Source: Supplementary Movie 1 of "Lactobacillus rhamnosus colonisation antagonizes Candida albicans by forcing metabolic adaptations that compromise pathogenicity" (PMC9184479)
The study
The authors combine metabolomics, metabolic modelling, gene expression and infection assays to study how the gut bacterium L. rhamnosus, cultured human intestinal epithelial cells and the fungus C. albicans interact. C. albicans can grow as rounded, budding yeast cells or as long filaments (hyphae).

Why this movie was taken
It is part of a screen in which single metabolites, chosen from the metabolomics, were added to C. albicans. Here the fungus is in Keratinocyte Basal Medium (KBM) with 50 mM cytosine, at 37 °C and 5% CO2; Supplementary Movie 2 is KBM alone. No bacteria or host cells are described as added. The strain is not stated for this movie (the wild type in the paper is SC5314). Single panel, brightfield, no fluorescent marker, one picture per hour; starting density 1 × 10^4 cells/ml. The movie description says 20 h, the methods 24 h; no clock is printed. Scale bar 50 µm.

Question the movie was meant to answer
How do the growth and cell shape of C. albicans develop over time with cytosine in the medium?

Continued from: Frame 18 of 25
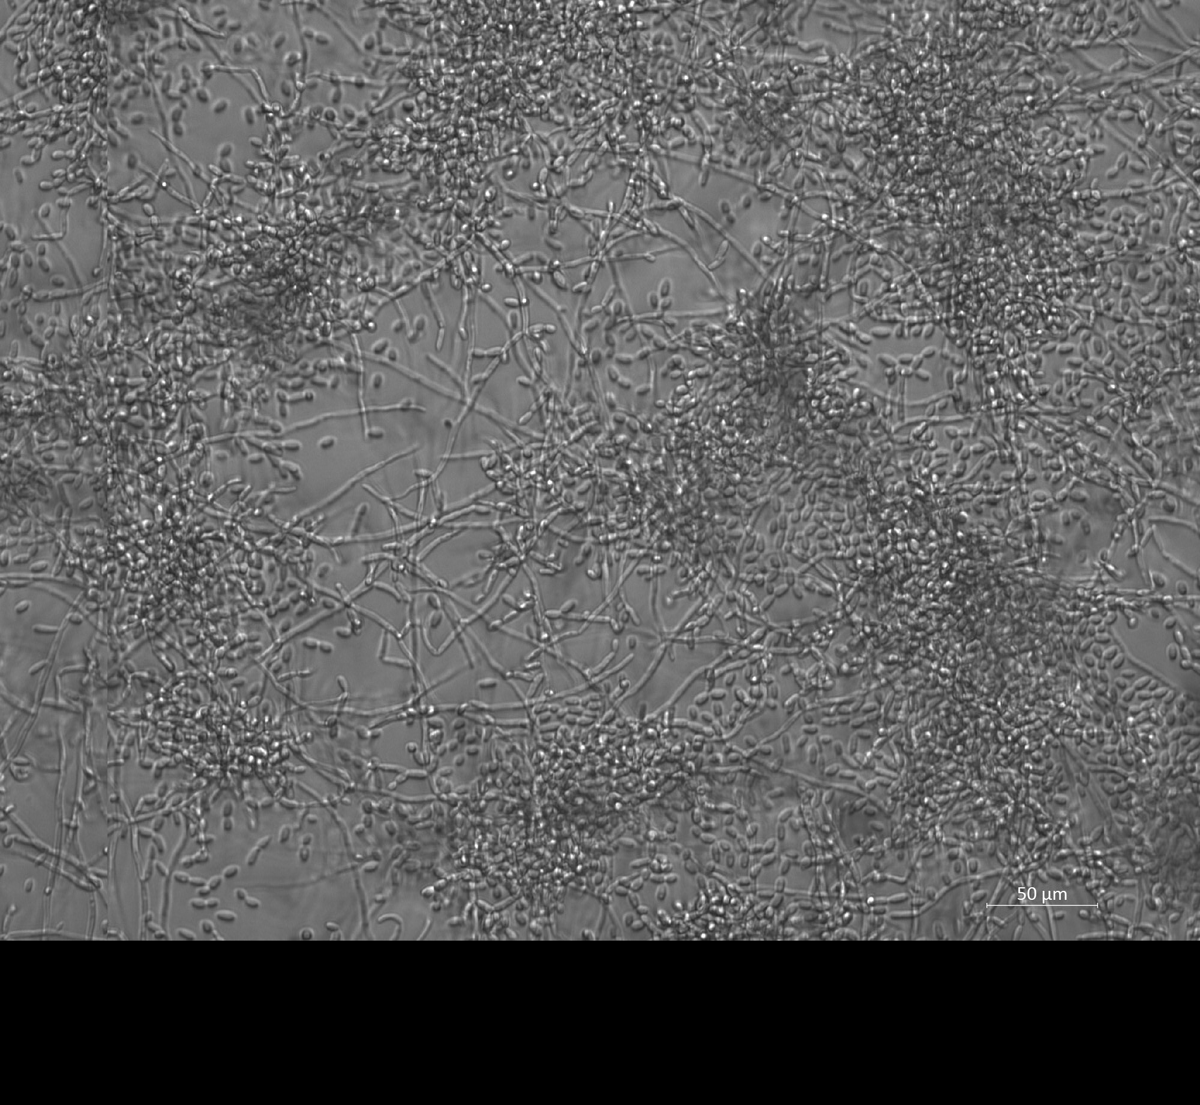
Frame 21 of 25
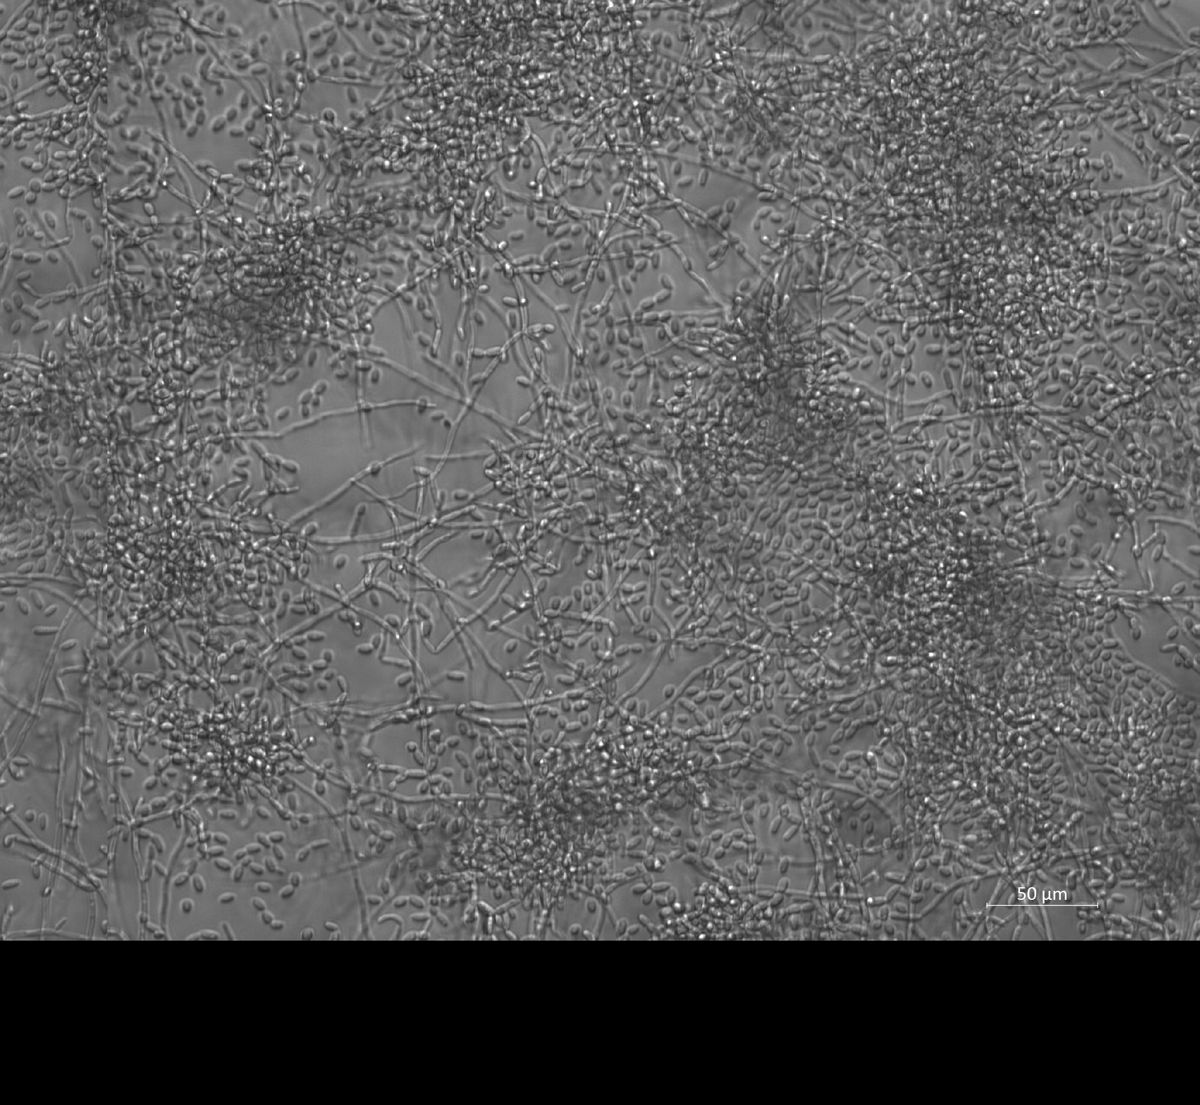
The population keeps adding yeast-form cells while its hyphal network has almost stopped extending. Hyphae hold nearly the same layout for three hours, and the tips bordering the central gap advance only about 5 µm in total, if at all, continuing the earlier slowdown. Polarised secretion at these tips has probably waned, although buried tips cannot be judged.

Oval cells spread into the remaining spaces, including the small pocket between the crowded colonies, where a few attached or chained cells give way to scattered singles and pairs. Shedding and continued budding probably both contribute, and settling from above could too. Free cells still rarely show germ tubes. With a longer period now observed, recent birth alone looks a weaker explanation, although turnover continues.

The central gap remains partly open and the dense colonies barely expand, so net growth may be slowing. Nutrient depletion is plausible, but overlapping cells prevent a reliable count. Hyphae in KBM alone are also static at this age, without any loose yeast. Tip arrest therefore happens with or without cytosine, and what goes with cytosine is the yeast population around the arrested hyphae.

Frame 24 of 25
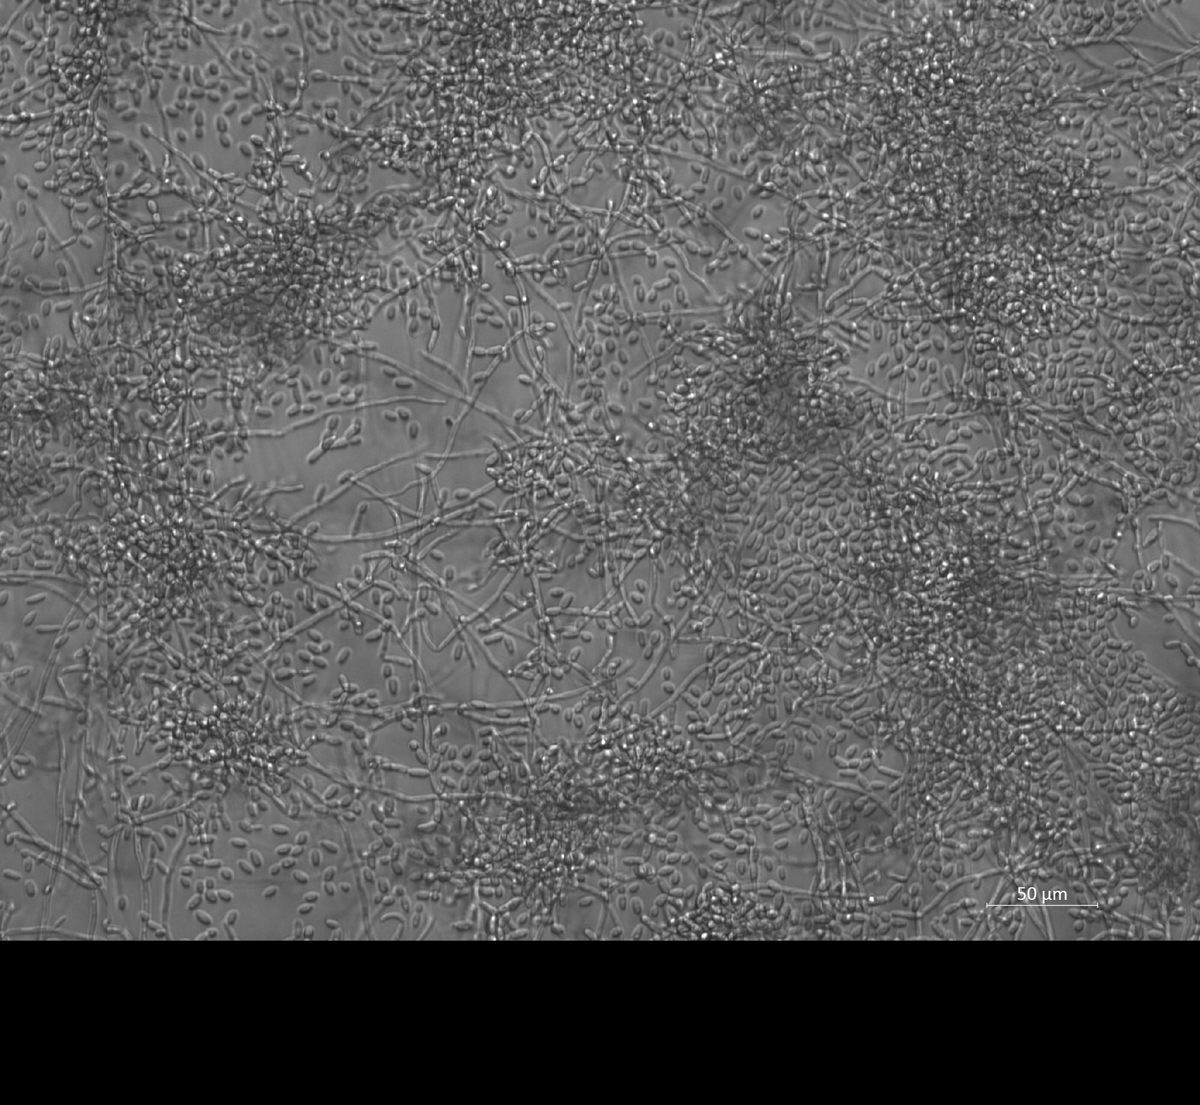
The population has settled into a yeast-dominated state: its hyphal scaffold is almost static while free yeast keep accumulating and moving. The long hypha crossing the central gap advances only about 3–5 µm in three hours, the same slow creep as in the three hours before, and neighbouring tips barely move. Colony borders also hold. Loss of tip-focused secretion or limiting nutrients could explain this; brightfield cannot separate them.

More oval cells fill the pocket beside the central colony, but other gaps stay open and some cells change position or disappear between hours. Local density therefore reflects drift and settling as well as budding, making it a poor measure of division rate. A small forked group of joined, elongated cells, probably the same loose fragment seen beside the gap since about twelve hours, swings and shifts from the colony edge into the central gap. It keeps much the same few cells, so it has been carried about without visibly growing, or it sheds its daughters as fast as it makes them.

Free cells still rarely show germ tubes, so weak filament induction appears sustained. KBM alone at this age is a motionless hyphal mat without loose yeast, so this sustained yeast state goes with cytosine, at least in the one field of each.

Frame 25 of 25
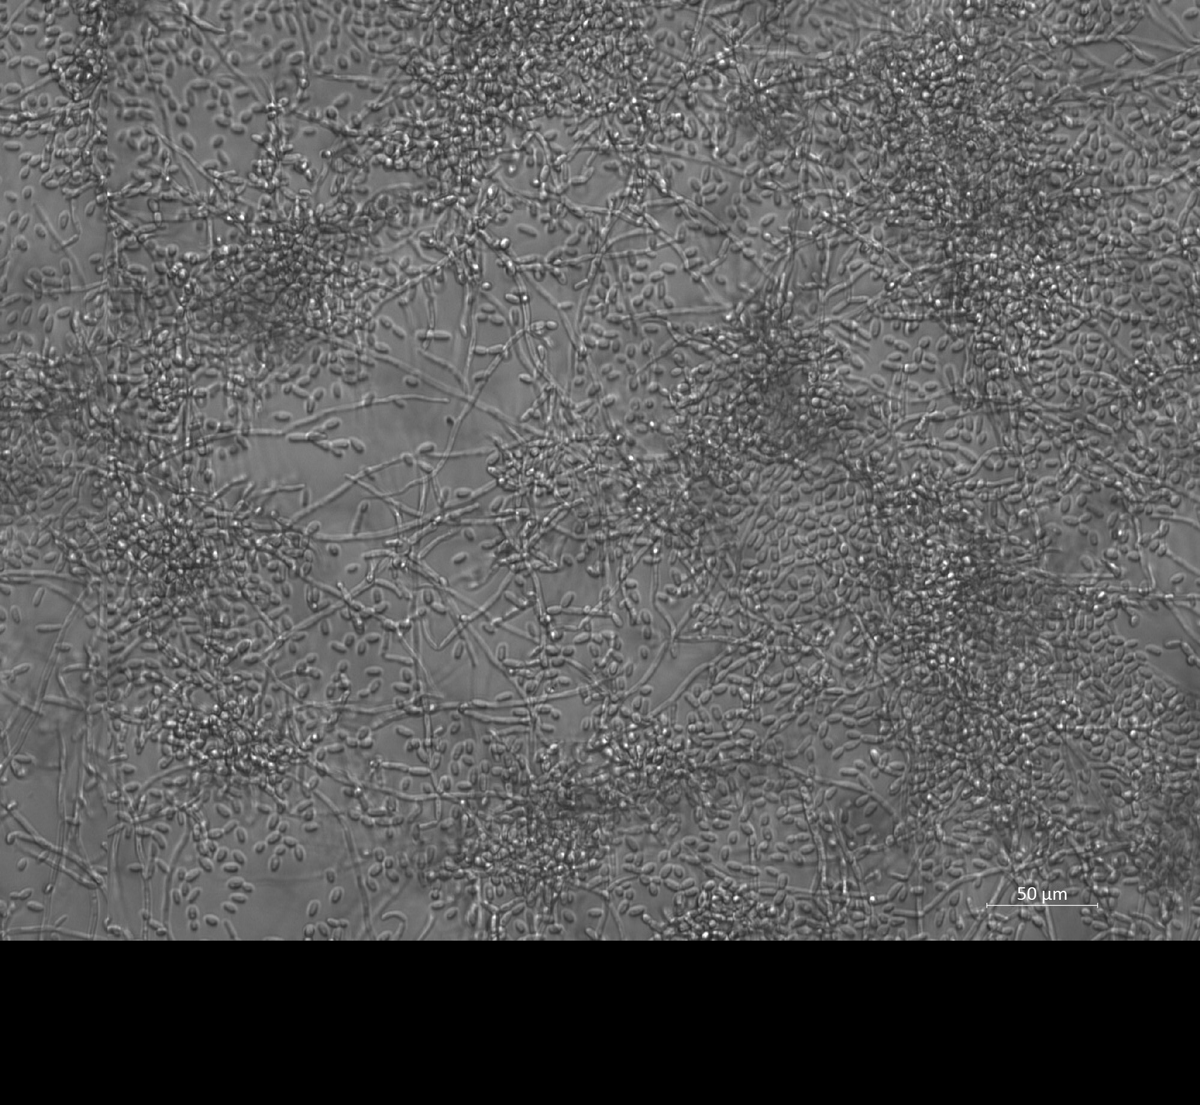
The population ends in the same yeast-dominated state: its hyphal framework holds its layout over this last hour, while loose oval cells change places around it. In the pocket beside the central colony, free cells take new positions without an obvious rise in density, so drift and settling could explain most of the change and division cannot be measured. The forked group, probably still the same one, has swung back toward the colony edge and lies beside a hypha with oval cells around it. It is therefore mobile, but it has not visibly enlarged or founded a new colony.

Across the movie, *C. albicans* with cytosine germinates, extends and branches, then buds off yeast as visible hyphal tips nearly stop. KBM alone follows the same early course and its tips also stop, but it ends as a hyphal mat with no visible population of loose yeast. Cytosine thus permits hyphae at first and is probably needed, in this setting, for the later return to yeast. The route is unknown: cytosine itself, uracil, ammonia or a changed medium could each act.

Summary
*Candida albicans* can hold secretion and wall synthesis at one tip, making a hypha, or spread it over a bud, making a yeast cell. Here it used both programmes in sequence. About sixteen separate yeast cells or mother–bud pairs began the movie, and more settled during the first hour. By 1 h about 60% of the cells and pairs on the surface had germ tubes, and leading hyphae then extended about 18–28 µm per hour. From 3–5 h, second filaments and branches multiplied the growing tips, building networks by 8 h. At 9–11 h, older hyphae in colony interiors produced plump oval cells with pinched bases, probably lateral yeast, while outer tips kept extending. Free yeast became common at 12–14 h and formed near-continuous sheets in places by 17 h. A followable tip slowed to about 15 µm per hour at 11–14 h and 6–9 µm per hour at 14–17 h, then crept at about 1.5 µm per hour. At 24 h, loose yeast lay around a mostly static hyphal scaffold. KBM alone made hyphae in the same way but no visible population of yeast. Weakened filament induction with cytosine is a probable cause; uracil, ammonia, pH, farnesol and nutrient loss were not measured. Times assume hourly frames.

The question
With cytosine, *C. albicans* grows strongly and changes form: yeast at 0 h (frame 1), branched hyphae by 8 h (frame 9), mixed growth from about 10 h, abundant yeast shed among hyphae by 14 h (frame 15), and a yeast-dominated population with little visible hyphal extension at 20–24 h (frames 21–25). The movie answers the descriptive question clearly for the first 11 h and only partly later, because piled-up, drifting cells prevent counts and division rates. The KBM-alone movie gives the comparison. Germination by 1 h (about 60% in both) and early tip speed (about 20–28 µm per hour for a followed control tip) are alike, so cytosine does not block or clearly speed filamentation at first. From about 9–10 h they part: KBM alone keeps making tubular branches and ends as a hyphal mat. Its hyphae also stop, by about 16 h, so tip arrest is not a cytosine effect; the production and release of yeast goes with cytosine. Crowding alone is unlikely to explain it, since the control field began denser (about 200 against 120 cells or pairs per mm² at 1 h). There is one field of each, so replicates are needed.

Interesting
1. With cytosine, old interiors bud while outer tips stay hyphal (about 10–14 h); KBM alone shows no such budding. Compartment age or local conditions may decide where the cytosine effect acts. I am confident of the pattern and fairly confident that it depends on cytosine, but not of its route. Uracil or ammonia in place of cytosine, an *fca1* mutant, and an *NRG1* or *PES1* reporter would help to separate the possibilities.

2. Late free yeast rarely germinate, whereas about 60% of the early settled cells did within an hour. The medium may have become inhibitory, or the newborn cells may be less responsive. I am fairly confident of the difference, though turnover and overlap could hide some germ tubes. Swapping early and late cells between fresh and spent medium, with and without cytosine, with farnesol and pH measured, would distinguish these.

3. Two isolated germlings have few branches at 8 h, beside densely branched colonies, but send out more filaments by 11 h. Lateness explains at most one. The other germinated within the first hour, yet one of its tubes stalled and the other gained only about 10–15 µm per hour, so that cell may simply have been slow; neighbour effects are possible. My confidence is low with two examples. Tracking many germlings at minute intervals, aligned by germination time and spacing, would test this.

